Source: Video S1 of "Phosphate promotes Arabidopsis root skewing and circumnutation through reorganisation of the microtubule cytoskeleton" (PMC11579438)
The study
The authors grow Arabidopsis thaliana seedlings on agar plates with different phosphate concentrations and test whether and how phosphate affects the direction in which roots grow.

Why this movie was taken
It follows root growth over days in two wild-type ecotypes side by side on one plate, Col-0 (left) and Ws-4 (right), on half-strength MS medium with 300 µM phosphate; a companion movie uses 1250 µM. Seedlings had grown 3 days before filming. The plate stands tilted at 70° and is filmed from the front with a phone and macro lens. There is no fluorescent marker. Images were taken every 10 min under 16 h light / 8 h dark; dark-period images were removed, so the movie jumps across each night. The printed green clock (06:00 in the first frame, 22:00 in the last) appears to be time of day, not elapsed time. The legend says 6 days of imaging; whether this file covers all of them is unsure. No scale is given.

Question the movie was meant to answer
How do the length, growth rate and growth direction of the primary root change over time at this phosphate level, and do the two ecotypes differ?

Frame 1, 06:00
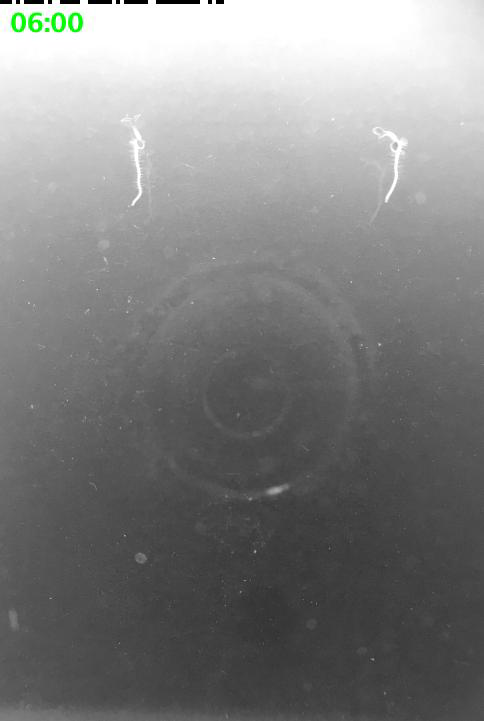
Two young Arabidopsis seedlings are extending their primary roots over tilted agar, Col-0 on one side and Ws-4 on the other. Each root is driven by its tip: the meristem supplies cells, which expand lengthwise in the elongation zone just behind it and then mature and form root hairs. From other work, sedimenting starch grains in the columella of the root cap sense gravity, and auxin redistributed toward the lower flank slows elongation there, bending the root downward. On a tilted plate, the tip also presses against the agar, so touch, circumnutation and twisting of epidermal cell files can deflect it sideways into waves or a steady skew. The experiment asks how this balance plays out at 300 µM phosphate, and whether the ecotypes differ.

Three days into growth, both seedlings have small shoots and short, unbranched roots of similar length; the fainter line beside each is probably a reflection or shadow, not a second root. Fine hairs fringe the older part of each root, while the tip is smooth, as expected for dividing and elongating cells. Both roots point mainly downward, but their tips already lean to the same side, Col-0's away from Ws-4 and Ws-4's toward Col-0. One frame cannot distinguish lasting skew from a passing wave.

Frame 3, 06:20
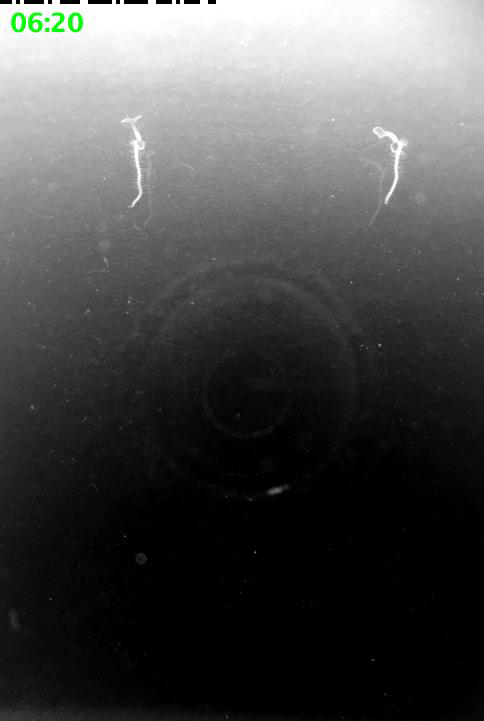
Both roots are probably still elongating, but 20 minutes is too short to show it clearly. Each tip lies at most a hair's breadth lower than before, too little to separate from image flicker. That fits the known pace: young Arabidopsis roots typically grow a tenth to a few tenths of a millimetre per hour, because tip advance is the summed, gradual lengthening of many cells as turgor stretches their loosened walls. A bend likewise needs one flank to out-elongate the other over a measurable length, so neither root could yet show a new wave. Both tips keep their lean to the same side, and no ecotype difference in rate can be read.

The faint line beside the Col-0 root now shows a curved end echoing the real tip, which supports reading it as a reflection or shadow. The darker background reflects lighting or exposure, not a change in the plants.

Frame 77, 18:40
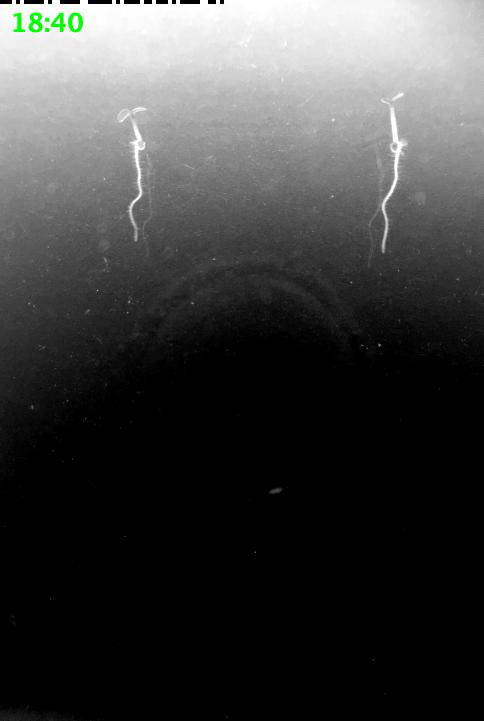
Both primary roots elongate through the day and steer back toward gravity, so the shared sideways lean was part of a wave, not yet a lasting skew. The two tips turn almost in step, passing vertical between about 09:30 and 10:00, and both overshoot. Col-0 swings about 20° toward Ws-4 by early afternoon and is near vertical again by about 17:30. Ws-4 swings only about 10° away from Col-0, recrosses vertical soon after 13:00, leans about 12° toward Col-0 around 16:00 to 17:00, and is near vertical by 18:40. The earlier bends stay in place behind the advancing tips, as expected when curvature formed in the elongation zone is fixed as cells mature. Auxin-driven gravitropic correction with overshoot, plus touch or circumnutation, probably produces this, but the movie cannot separate them.

The Ws-4 tip advances about 1.4 times as far as Col-0's, a gap that opens mainly after midday as Col-0 slows; one seedling each cannot establish an ecotype difference. Ws-4's bent-over hypocotyl stands up in a little over two hours and then lengthens, while its cotyledons open, probably reflecting hook opening with shoot gravitropism or phototropism. Col-0's cotyledons also spread and enlarge.

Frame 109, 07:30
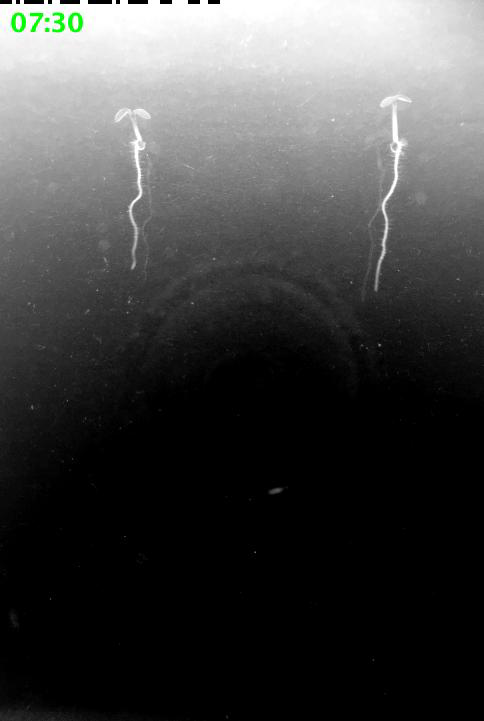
Both primary roots keep elongating through the evening and the unfilmed night, so extension continues in darkness. Each tip's average night pace is about a sixth below its evening rate, but the gap hides any brief speeding or slowing. Carbon released from reserves or from starch stored by day probably sustains this growth. Ws-4 again gains more length, about two fifths more than Col-0, still with one seedling each.

The Ws-4 tip drifts toward Col-0 in the evening, to nearly 20° by 22:00, then straightens during the night: its new tissue runs down to vertical, and by 06:20 to 07:30 the tip leans only about 5°. Col-0 stays within about 5° of vertical in the evening and is vertical at 06:20, then leans about 10° away from Ws-4 by 07:30. Gravitropic correction therefore also works in darkness in Ws-4. Both tips again end on the same side as at the start, which hints at a weak shared skew beneath the waves; surface contact, epidermal twisting or uneven light could cause it.

The Ws-4 cotyledons are level by 06:40 and droop by 07:30, while Col-0's spread more evenly, probably through petiole and blade expansion combined with daily leaf movement.

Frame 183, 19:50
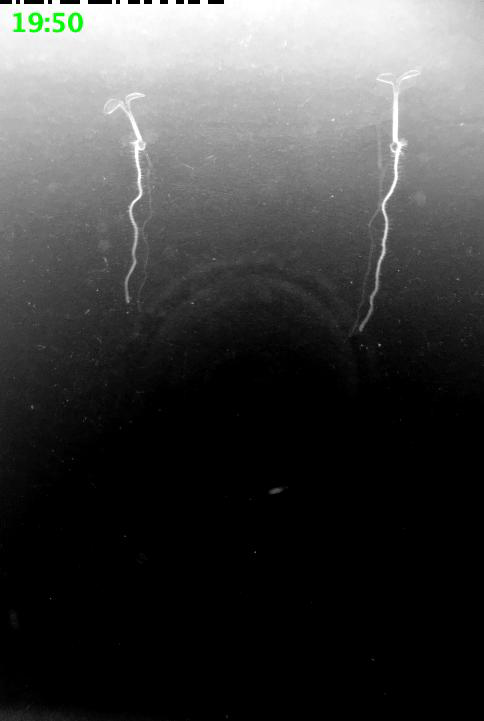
Both primary roots keep elongating through the day; their tips first lean together, then their steering separates. By about 09:30 to 10:30 both tips lean 20 to 25° to the shared side. Ws-4 straightens to about 5° around 12:30, then veers again toward Col-0, reaching about 30° by 17:30 and holding it into the evening. Col-0 keeps its lean until about noon, then returns slowly, passes vertical near 16:00 and points about 10° toward Ws-4 around 19:00, leaving a shallow bend fixed behind it. The shared morning lean would fit a common cue such as uneven light, but that alone cannot explain the afternoon mismatch; each root probably runs its own cycle of touch or circumnutation deflection and gravitropic correction. A weak skew is better supported in Ws-4 than in Col-0.

Ws-4 adds about a quarter more root, its advantage shrinking from about a third before noon to a fifth afterward, so its lead is not a steady rate difference. Neither root shows a lateral branch.

Both hypocotyls lengthen, Ws-4's upright and Col-0's tilted away from its neighbour. Cotyledons rise from late afternoon, Ws-4's from its morning droop, consistent with daily, probably clock-influenced leaf movement.

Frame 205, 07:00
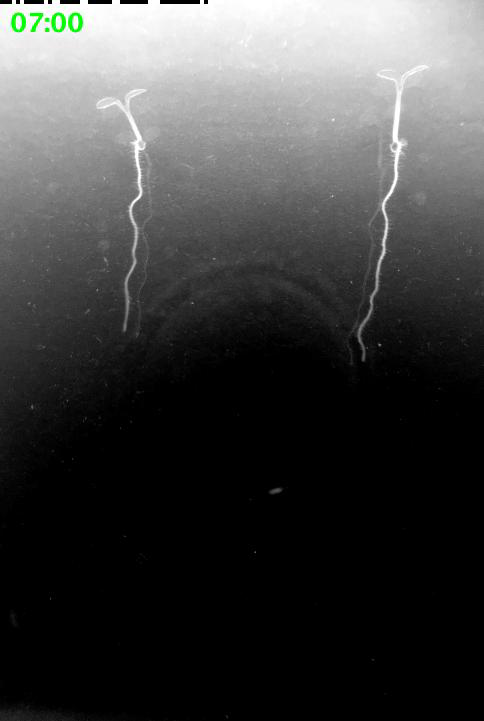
Both primary roots keep elongating through the evening and the unfilmed night, and the Ws-4 root reverses its steering. The Ws-4 tip already begins to correct in the evening, its lean easing from about 30° at 19:30 to about 15° by 21:40. Overnight it passes vertical and lays down tissue slanting 20 to 25° away from Col-0, leaving a rounded bend behind it; by 06:20 to 07:00 the extreme tip is close to vertical again. Gravitropic correction with overshoot would do this, probably as auxin redistribution slows elongation on the lower flank, though touch or circumnutation could contribute. The support I gave for a skew in Ws-4 should be weakened: its older root is still displaced toward Col-0, but the tip does not hold that direction. Col-0 grows almost straight down, with only a slight lean away from Ws-4.

Ws-4 adds only slightly more root than Col-0 overnight, so its growth advantage has shrunk. Average night pace is within about a tenth of the evening pace in both, so darkness does not stop extension.

Col-0's cotyledons are spread wider by morning, and the Ws-4 hypocotyl tilts slightly away from its neighbour, probably through uneven elongation.

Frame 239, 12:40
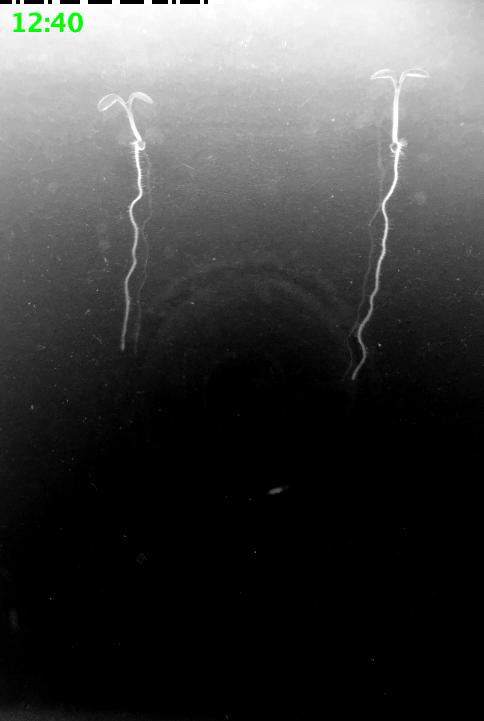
The Ws-4 root swings back toward Col-0, beginning the next half of a wave, while Col-0 holds an almost straight course. The Ws-4 tip, near vertical at 07:00, starts turning within the next hour, leans about 25° by 09:30 and nearly 30° by 11:00, then holds a lean of 20 to 25° at 12:40, leaving a second, opposite bend just behind it. Because this turn leads away from vertical, simple gravitropic correction cannot explain it; overshoot, touch or circumnutation probably contributes. The return to the same side again supports a root waving around a slightly tilted axis. Col-0 leans at most about 10° away from its neighbour, around 09:30, and is nearly vertical by noon.

Both tips advance steadily through the morning. Ws-4's curved path adds only slightly more root than Col-0, and its downward gain is no greater, so steering reduces its descent without obviously slowing extension.

The raised Ws-4 cotyledon lowers to level by about 08:00, and Col-0's blades arch downward by midday, consistent with daily leaf movement plus blade expansion.

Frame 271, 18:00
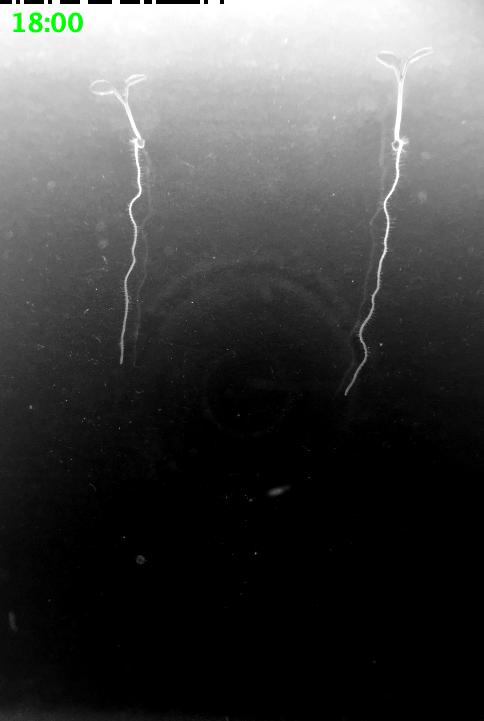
The Ws-4 root now holds its lean instead of correcting it. For more than five hours its tip extends in a nearly straight line about 25° from vertical, toward Col-0. In other Arabidopsis work, a root displaced this far usually begins bending down within a few hours, so something probably opposes gravitropism here, such as friction and touch against the agar, twisting epidermal files, or a weak response at small angles. This sustained course supports waving around a tilted axis better than simple overshoot. Col-0 grows almost straight down and loses most of its slight lean.

Both roots advance steadily. Ws-4 adds perhaps a quarter more length, but much of the difference is sideways, so the tips descend by similar amounts. Hairs are now distinct along Ws-4's recent bends, consistent with maturing cells fixing that curvature, though sharper focus contributes.

Cotyledons of both seedlings rise, mainly after about 15:20, repeating the previous afternoon's movement and strengthening the case for a daily rhythm.

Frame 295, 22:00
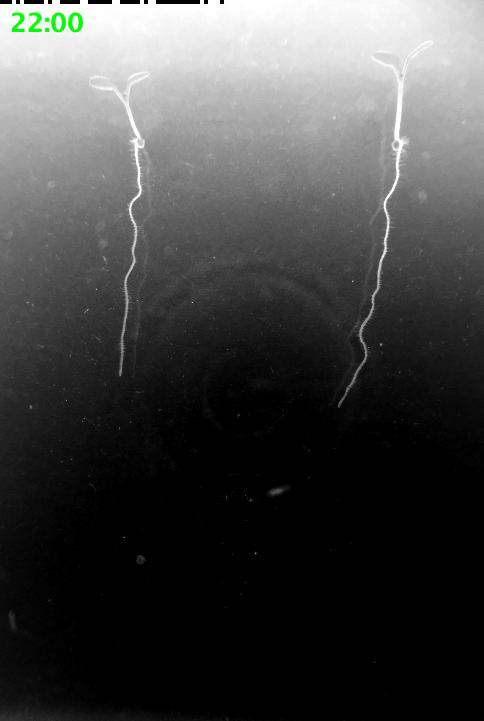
The Ws-4 root still does not correct its lean. Its tip keeps elongating toward Col-0 about 30° from vertical, so this course has now lasted more than nine hours. That persistence further weakens simple overshoot. Gravitropic bending is probably being balanced by surface contact or friction, or by twisting of the epidermal cell files, though no cell files or forces can be seen here. Col-0 extends almost straight down, showing that this seedling holds a near-vertical course on the same plate.

Both tips descend steadily by nearly equal amounts. Ws-4 produces slightly more root, but spends the extra on sideways travel. By the close of the third filmed day, its tip lies much farther sideways from the root base than Col-0's, in the same direction. This fits waving around a tilted axis, still with one seedling per ecotype. Neither root has a visible lateral branch.

One Ws-4 cotyledon rises further until about 20:00, then nearly stops; Col-0's change only slightly, consistent with daily leaf movement.

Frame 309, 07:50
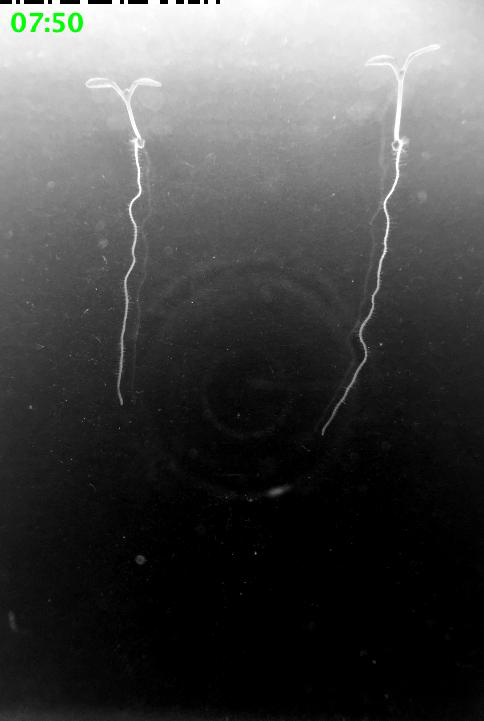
The Ws-4 root carries its lean through the unfilmed night: by 06:20 its tip has added a nearly straight stretch about 30° from vertical toward Col-0, though the gap could hide a brief deviation. After about 07:00 the extreme tip steepens, to just over 20° by 07:50. That is probably the start of gravitropic correction, with the lower flank elongating less.

Col-0 descends almost vertically for most of the night, but by 06:20 its tip already hooks about 15° toward Ws-4 and still does at 07:50, a deflection that could be circumnutation, touch or minor correction. Both tips descend equally, and Ws-4 makes only about a seventh more root, spent sideways. The night average is about a tenth below the evening pace in both, so elongation slows only slightly in darkness, again consistent with stored carbon sustaining it.

Col-0's cotyledons are still raised at 07:00 but spread nearly level by 07:30, and Ws-4's lower slightly, repeating the morning descent and supporting a daily leaf rhythm driven by the clock, light or both.

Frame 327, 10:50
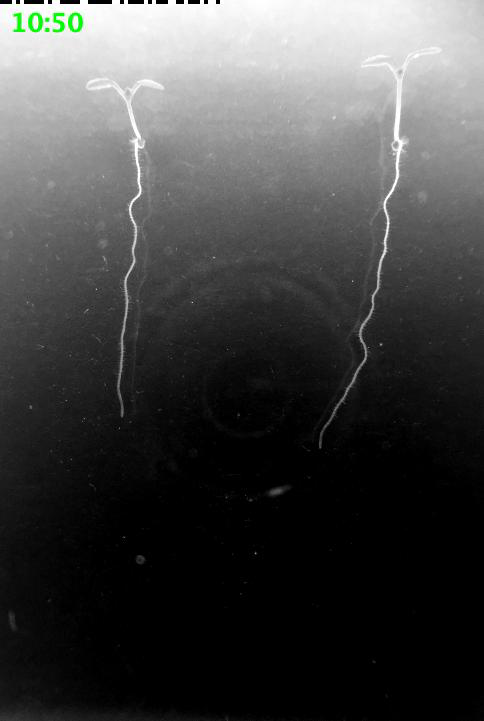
The Ws-4 root finally bends back toward gravity, confirming the correction I suspected at 07:50. Its tip, already below 20° from vertical at 08:00, is within 10° by about 09:30 and about 5° by 10:50, leaving a gentle bend above it. Slower elongation on the lower flank, driven by auxin, probably produces this. Gravitropism was therefore not lost while the tip leaned more than 20° for roughly 23 hours, from about 09:00 the previous day, but was probably held in balance by surface contact or epidermal twisting. What tipped that balance cannot be seen, and circumnutation could contribute.

Col-0's hook toward Ws-4 does not grow into a wave: its newest tissue extends almost straight down, and the shallow curve is left behind the tip. Both roots elongate roughly two fifths faster than their average during the night, so growth quickens in the light, and by almost equal amounts. With Ws-4 now steeper, little of its growth goes sideways.

Ws-4's cotyledons lower slightly and Col-0's tips spread a little, continuing the morning leaf movement, probably with some blade expansion.

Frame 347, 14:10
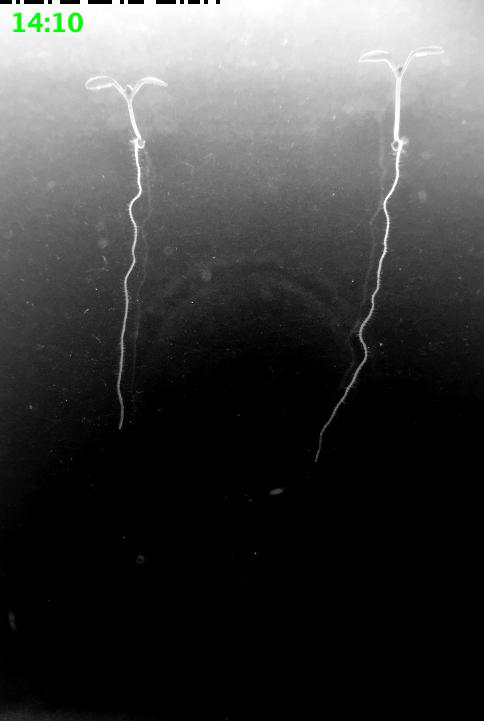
The Ws-4 root's return toward gravity proves partial and brief. Its tip keeps growing steeply downward until about 12:00, then drifts back toward Col-0, and by 14:10 the newest tissue leans roughly 15° from vertical. Gravitropism therefore steepens this root without holding it plumb, which supports waving around a tilted axis. As gravity's bending signal weakens near vertical, a small persistent bias, such as epidermal twisting, surface contact or uneven light, could probably take over again.

Col-0 also swings back. Its tip, still pointing slightly toward Ws-4 at 10:50, turns through vertical and by 13:40 to 14:10 points slightly away, leaving a shallow S behind it. The two tips drift the same way within about an hour or two of each other, which fits a shared bias, but could be coincidental phases of separate waves.

Both elongate steadily and by similar amounts, with Ws-4's small extra close to reading error. The cotyledons of both seedlings reach slightly farther outward, probably through blade expansion, and one Ws-4 blade lifts a little.

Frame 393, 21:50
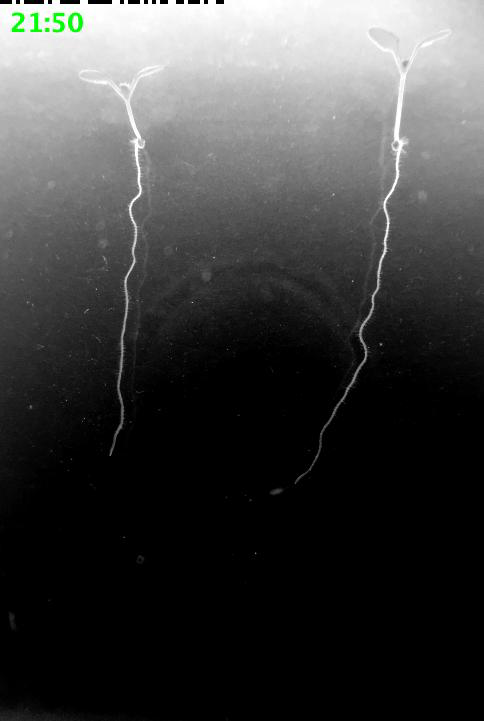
The Ws-4 root bends further away from gravity, even though the pull to correct should be growing. Its newest tissue, about 15° from vertical at 14:10, keeps turning toward Col-0 and, mainly after 18:00, leans roughly 45° by 20:00 and holds it. My idea that a bias wins only where gravity's signal is weak near vertical is therefore not enough, because in other work gravitropic signalling strengthens with tilt over this range. Touch, circumnutation or epidermal twisting is probably actively driving the turn, or the gravitropic response is temporarily damped.

Col-0 swings the same way earlier, to just over 20° by about 16:15, steepens to about 12° around 19:30 while Ws-4 is still tilting, then leans again to nearly 20°. The shared direction strengthens the case for a common bias, with Col-0 resisting it better, though in single seedlings.

Both roots add nearly equal length, so Ws-4's steering, rather than slower elongation, now makes it descend about a fifth less than Col-0.

Cotyledons rise again, mainly after about 16:40 and most in Ws-4, repeating the daily movement.

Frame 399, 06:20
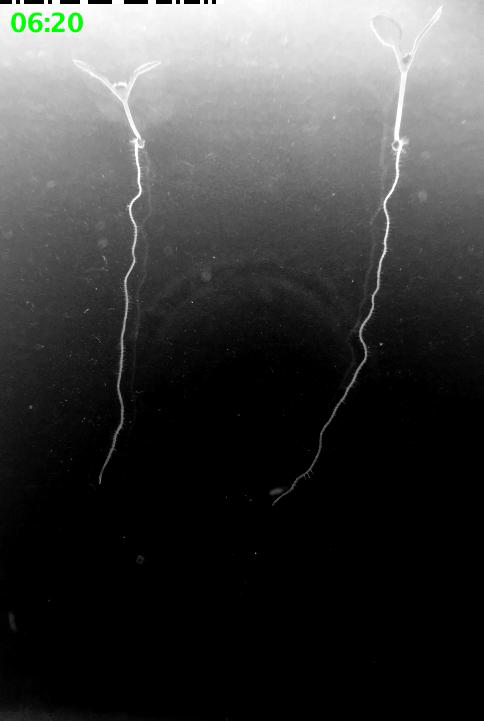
The Ws-4 root does not correct its steep lean during the unfilmed night. It tilts a little further, its new tissue reaching about 55° from vertical part-way through, then eases back to about 45° by morning, so the slightly wavy stretch averages about 47° toward Col-0. Gravitropic bending therefore probably balances the sideways drive, from surface contact or epidermal twisting, at a steeper lean than before, though a damped gravity response would look the same. Col-0 does recover: its new tissue starts 20 to 25° from vertical and curves down to roughly 10° by morning, consistent with slower elongation on the lower flank.

Ws-4 makes almost the same length of root, the difference being within reading error, yet descends about a quarter less. Hairs now project from its recent bend, as that tissue matures and fixes the curve. A tiny bump stands out by 06:20 on the outer side of an old bend near Col-0's root base, probably its first lateral root emerging.

The cotyledons of both seedlings stand higher than at 21:50, most clearly in Ws-4, extending the evening rise. The clearer structure between Col-0's petioles is probably its first true leaves emerging.

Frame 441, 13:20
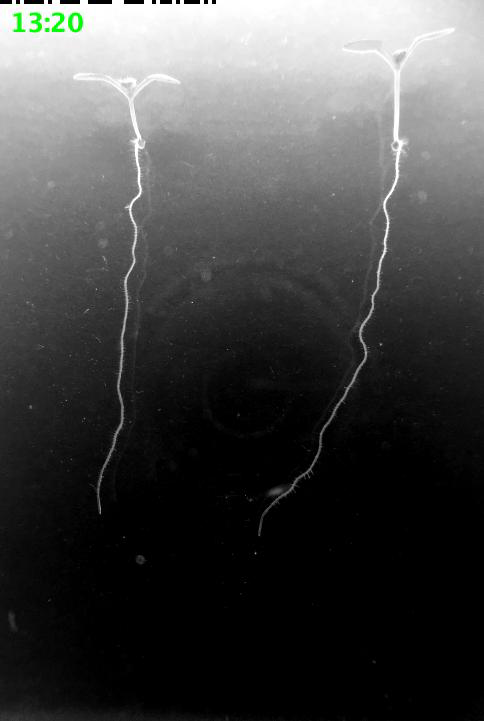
The Ws-4 root now breaks out of its steep lean and bends back toward gravity. Its tip still advances about 40° from vertical until roughly 08:30, then turns progressively, and its newest tissue lies within about 10° of vertical from around 12:10. Gravity sensing is therefore intact, so any damping was temporary. Auxin-slowed elongation on the lower flank is probably the cause, once opposing contact or epidermal twisting weakens. As on the previous morning, the turn comes in the first hours of light, which hints at a daily influence or may be coincidence. Col-0 finishes its correction earlier and ends pointing slightly toward Ws-4, a small overshoot.

Both tips descend almost equally, and Ws-4's curved path is only about a tenth longer. New hairs along Ws-4's oblique stretch show those cells maturing and fixing the bend. Col-0's first lateral grows from a bump into a short stub, still on the outer side of its old bend.

Cotyledons of both seedlings fall, mostly by 08:40 in Col-0, though one Ws-4 cotyledon stays raised, while the hypocotyls become more upright. The descent repeats the morning leaf movement; the straightening probably reflects uneven hypocotyl elongation. A small dark leaf, probably Ws-4's first, enlarges between its petioles.

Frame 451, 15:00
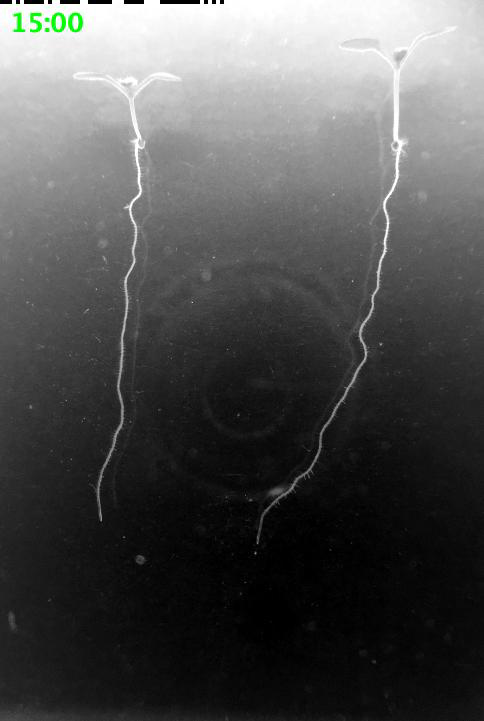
The Ws-4 root keeps the steep course it regained, so its gravitropic correction is lasting longer than the previous day's. Its tip has now grown within about 10° of vertical, still leaning slightly toward Col-0, for nearly three hours; the day before, drift was already visible by this stage. With the tip close to vertical, auxin flow to its two flanks is probably nearly balanced, so both sides elongate almost equally. The sharp bend stays fixed behind the tip in tissue that has stopped elongating. Whether the sideways drive has weakened or is only between waves cannot yet be told.

The Col-0 root also extends almost straight, still pointing slightly toward Ws-4, so its small overshoot is neither growing nor being visibly corrected. Both tips descend by similar small amounts, and Ws-4's slight extra is within reading error.

One Ws-4 cotyledon lifts and reaches slightly farther outward, probably blade expansion plus the beginning of the usual afternoon rise; Col-0's barely change.

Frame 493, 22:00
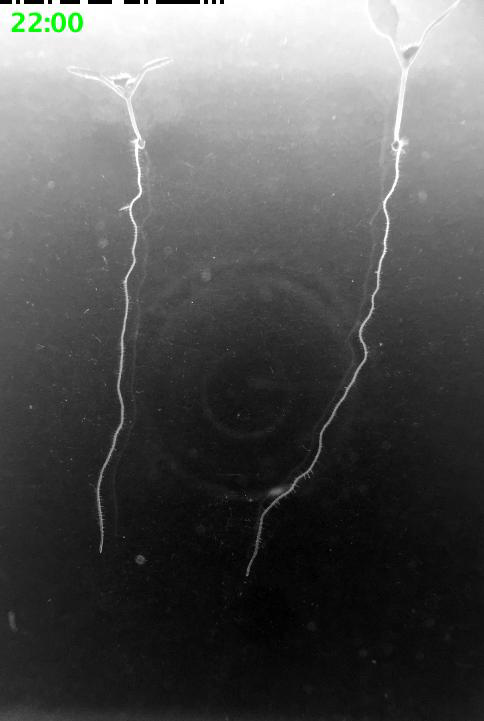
The Ws-4 root loses its near-vertical course again, but less strongly than the evening before. Its tip grows almost straight down until about 17:20 to 18:30, then drifts toward Col-0, and its new tissue slants roughly 20° from vertical while the extreme tip begins to steepen. The sideways drive had therefore only paused; repeated correction then drift supports waving around a tilted axis, and the later-day onset again hints at a daily influence. Col-0 drifts the same way more gently: still pointing 5 to 7° toward Ws-4 until about 17:00, it reaches vertical by about 20:00 and points slightly away by 22:00. Both tips add nearly equal length, and hairs emerge along newly matured tissue.

Col-0's first lateral root lengthens by more than half, from the outer side of an old bend near the root base, and a bump appears at a lower bend. In other work, laterals form on the convex side of bends, where auxin is proposed to accumulate (PMC4762386). Ws-4 shows at most a slight bump on its upper root.

Ws-4's cotyledons rise steeply after about 16:10 as its hypocotyl tilts away from Col-0; Col-0's rise less, repeating the daily movement.

